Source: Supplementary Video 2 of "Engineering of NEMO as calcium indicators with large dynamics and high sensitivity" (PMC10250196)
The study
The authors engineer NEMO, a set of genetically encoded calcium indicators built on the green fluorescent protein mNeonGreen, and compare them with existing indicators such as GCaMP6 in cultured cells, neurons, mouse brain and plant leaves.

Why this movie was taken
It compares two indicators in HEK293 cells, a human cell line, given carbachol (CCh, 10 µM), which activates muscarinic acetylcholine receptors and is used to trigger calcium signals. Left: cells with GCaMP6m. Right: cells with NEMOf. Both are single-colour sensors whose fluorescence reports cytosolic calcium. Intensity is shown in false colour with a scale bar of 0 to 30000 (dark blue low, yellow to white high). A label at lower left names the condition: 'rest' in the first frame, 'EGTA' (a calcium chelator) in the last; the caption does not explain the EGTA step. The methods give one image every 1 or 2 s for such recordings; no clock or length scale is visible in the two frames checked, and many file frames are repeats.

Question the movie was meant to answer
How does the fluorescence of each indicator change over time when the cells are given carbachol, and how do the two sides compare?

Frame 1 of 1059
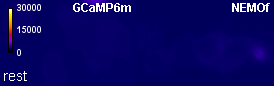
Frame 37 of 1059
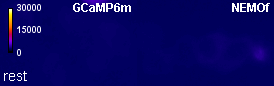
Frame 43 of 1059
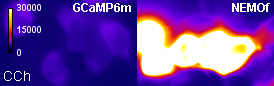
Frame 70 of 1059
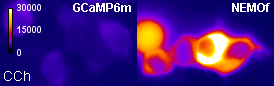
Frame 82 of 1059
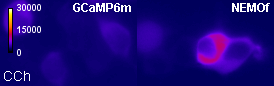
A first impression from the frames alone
Brightness rank reverses: the cell with most signal at rest and at high calcium gives smaller, later, slower carbachol spikes. Seen: the thin-process cell and its neighbour are the most visible cells at rest (1, 182, 346), and the thin-process cell stays bright longest after the first response (82) and on added calcium (936). In the oscillations, however, the nearly invisible round cell and pair spike first and higher (379, 403, 451-453), while the thin-process cell peaks lower (403, 472) and later holds a plateau (604-694). Known: a calcium indicator is also a calcium buffer, and more of it blunts and slows transients. Inference: this cell may express more NEMOf, so the sensor itself could be damping and delaying its spikes. Alternatives are weaker receptor signalling, higher resting calcium, or thicker cytoplasm.

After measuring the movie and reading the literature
Brightest resting cell gives weaker early calcium spikes
In a single chain of five cells, the one that glows most at rest gives smaller and later early calcium spikes than its three dimmest neighbours, but the lateness shrinks from about 28 to 4 movie frames and a less bright cell spikes weaker still; why is untested, and ordinary cell-to-cell differences are the likelier reading than damping by the sensor.

No test here measures how much sensor each cell holds, so cause is untested. What is seen concerns five touching NEMOf cells in one movie: a round cell, a touching pair, a thin-process cell and its neighbour.

Part of the observation holds. After decoding false colour to counts, the thin-process cell is brightest at rest (553 above background; neighbour 362; other three 163-206). In 2 of 2 early rounds it peaks at 9,600-13,800 against 18,800-23,900 in the round cell and pair, and it trails the pair in 3 of 3 rounds. The inverse ranking across five cells is not significant (rho -0.8 to -0.9, exact p 0.08-0.13). It is also temporary: after frame 545 this cell has the highest mean.

Its resting glow is not resting calcium, since the level is no lower in EGTA. Nor is sensor content established: four of five cells clip at high calcium, and in unclipped nuclei the thin-process cell is no brighter than the pair. The round cell reaches 27,400 in a spike but 5,900 at the calcium step with unchanged EGTA level, so that step does not report content. The authors also found in-cell NEMOf calibration unusable.

Against sensor damping: the neighbour is dimmer at rest yet spikes weaker and later; the pair-to-thin-process lag shrinks from 27-29 to 4 frames, though sensor content should hardly change; and the first carbachol rise in that cell is as prompt as in the pair. Spikes are only about 15-20% broader.

For sensor damping: both brighter-at-rest cells have weak spikes, including relative to their own first response (0.21 and 0.12 against 0.51-0.54); the thin-process cell falls slowest (half-fall frame 71 against 59-61); the neighbour's first rise is slow.

Position is a full confound: the dim cells are all on the left and spikes run left to right, with the last two cells nearly tied in round three. The GCaMP6m half trends the other way, on weak data.

The likeliest reading is ordinary variation among HEK293 cells; knockout HEK293 cells at the same carbachol dose show similar diversity, modelled by PLC activity. That indicators buffer calcium in proportion to expression is established. The paper plots variable single-cell traces, and basal and peak values separately, but not against each other. Damping of spike height is not excluded, but is not supported. A co-expressed red marker over many isolated cells would decide.

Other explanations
1. Sensor buffering in T and N (about 15%). For: all items listed AGAINST above; indicators are buffers (PMC4235368); NEMOf Kd about 440-530 nM; spike/EGTA 23 and 18 in T and N against 127-179 in the others. Against: N weaker than T, shrinking lag, T's prompt first rise, equal nuclear light at the Ca step, N's half-fall as fast as P's. A buffer should not by itself hold up a slow Ca-step level, so that points to influx or clearance (inference). The spike/EGTA ratio is also lowered by any autofluorescence.
2. Higher resting calcium in T: about 2%. Resting light (553) is no higher than light in EGTA (615).
3. Autofluorescence or thicker cytoplasm in T/N contributing to resting light (40-50%, can coexist). For: rest excess lies in T's cytoplasmic wedge, unmatched by nuclear light at the Ca step. Against: thickness alone scales rest and peak together and does not explain low spikes. No untransfected cell to test.
4. Position along the chain contributing to the lag (about 25%, can coexist). For: pair then T then N in 3 of 3 rounds by half-rise: 373-375/402/414; 449-452/471/477; 502/506/507 (T and N nearly tied in round three), with R leading each (onsets 353, 439, 497). Against: R also fired at 397-401 and 475-479 without an immediate pair spike; three rounds, no perturbation. Fully confounded with brightness, since the three dim cells are all on the left.
5. Display clipping: explains part of 'T stays bright longest' in cytoplasm and most of the look of Video 1; not T's or N's low spikes, which are unclipped.

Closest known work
Nearest on mechanism: PMC4235368 (opened): all calcium indicators are buffers and expression level affects both amplitudes and time constants. Same mechanism; differs in cells (neurons) and sensor. Nearest on behaviour: PMC12341962 (opened): HEK293 at 10 µM carbachol with diverse spikes and raised-baseline patterns explained by PLC variation; differs in being STIM1/2-knockout and in not comparing indicator content. PMC13238400 (opened): review, exogenous buffers including indicators slow and alter transients in astrocytes. PMC11550887 (abstract in search only): review of calcium buffering. Left as new: only an anecdotal inverse ranking in five NEMOf cells, not significant.

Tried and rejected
My first estimate that the round-three lag was zero (20% threshold) was wrong: half-rise timing gives 4 frames. Spill-over checked: P2 into T about 1%; N rises only modestly during T's frame-407 peak (513 to 1,020) before its own spike, so N's spikes are, if anything, overestimated. Edge-pixel unclipping dropped because cells change shape and halos overlap. A first N region lay on the cell edge and underestimated N; moved and re-measured. Automatic half-widths for T after frame 511 discarded because the signal does not return to baseline. The bright spot right of N (2,686 at rest, 1,885 in EGTA) was kept out of cell regions. Video 1: NEMOc regions brightest at rest (467, 359) half-fall at frames 117 and 91 against 65-75, but both clip; unclipped nuclei half-fall at 75 and 80. Video 3: too dim at rest to rank, other stimulus. GCaMP6m regions overlap on a high background, and their resting light includes resting calcium, so rho +0.9 is only suggestive.

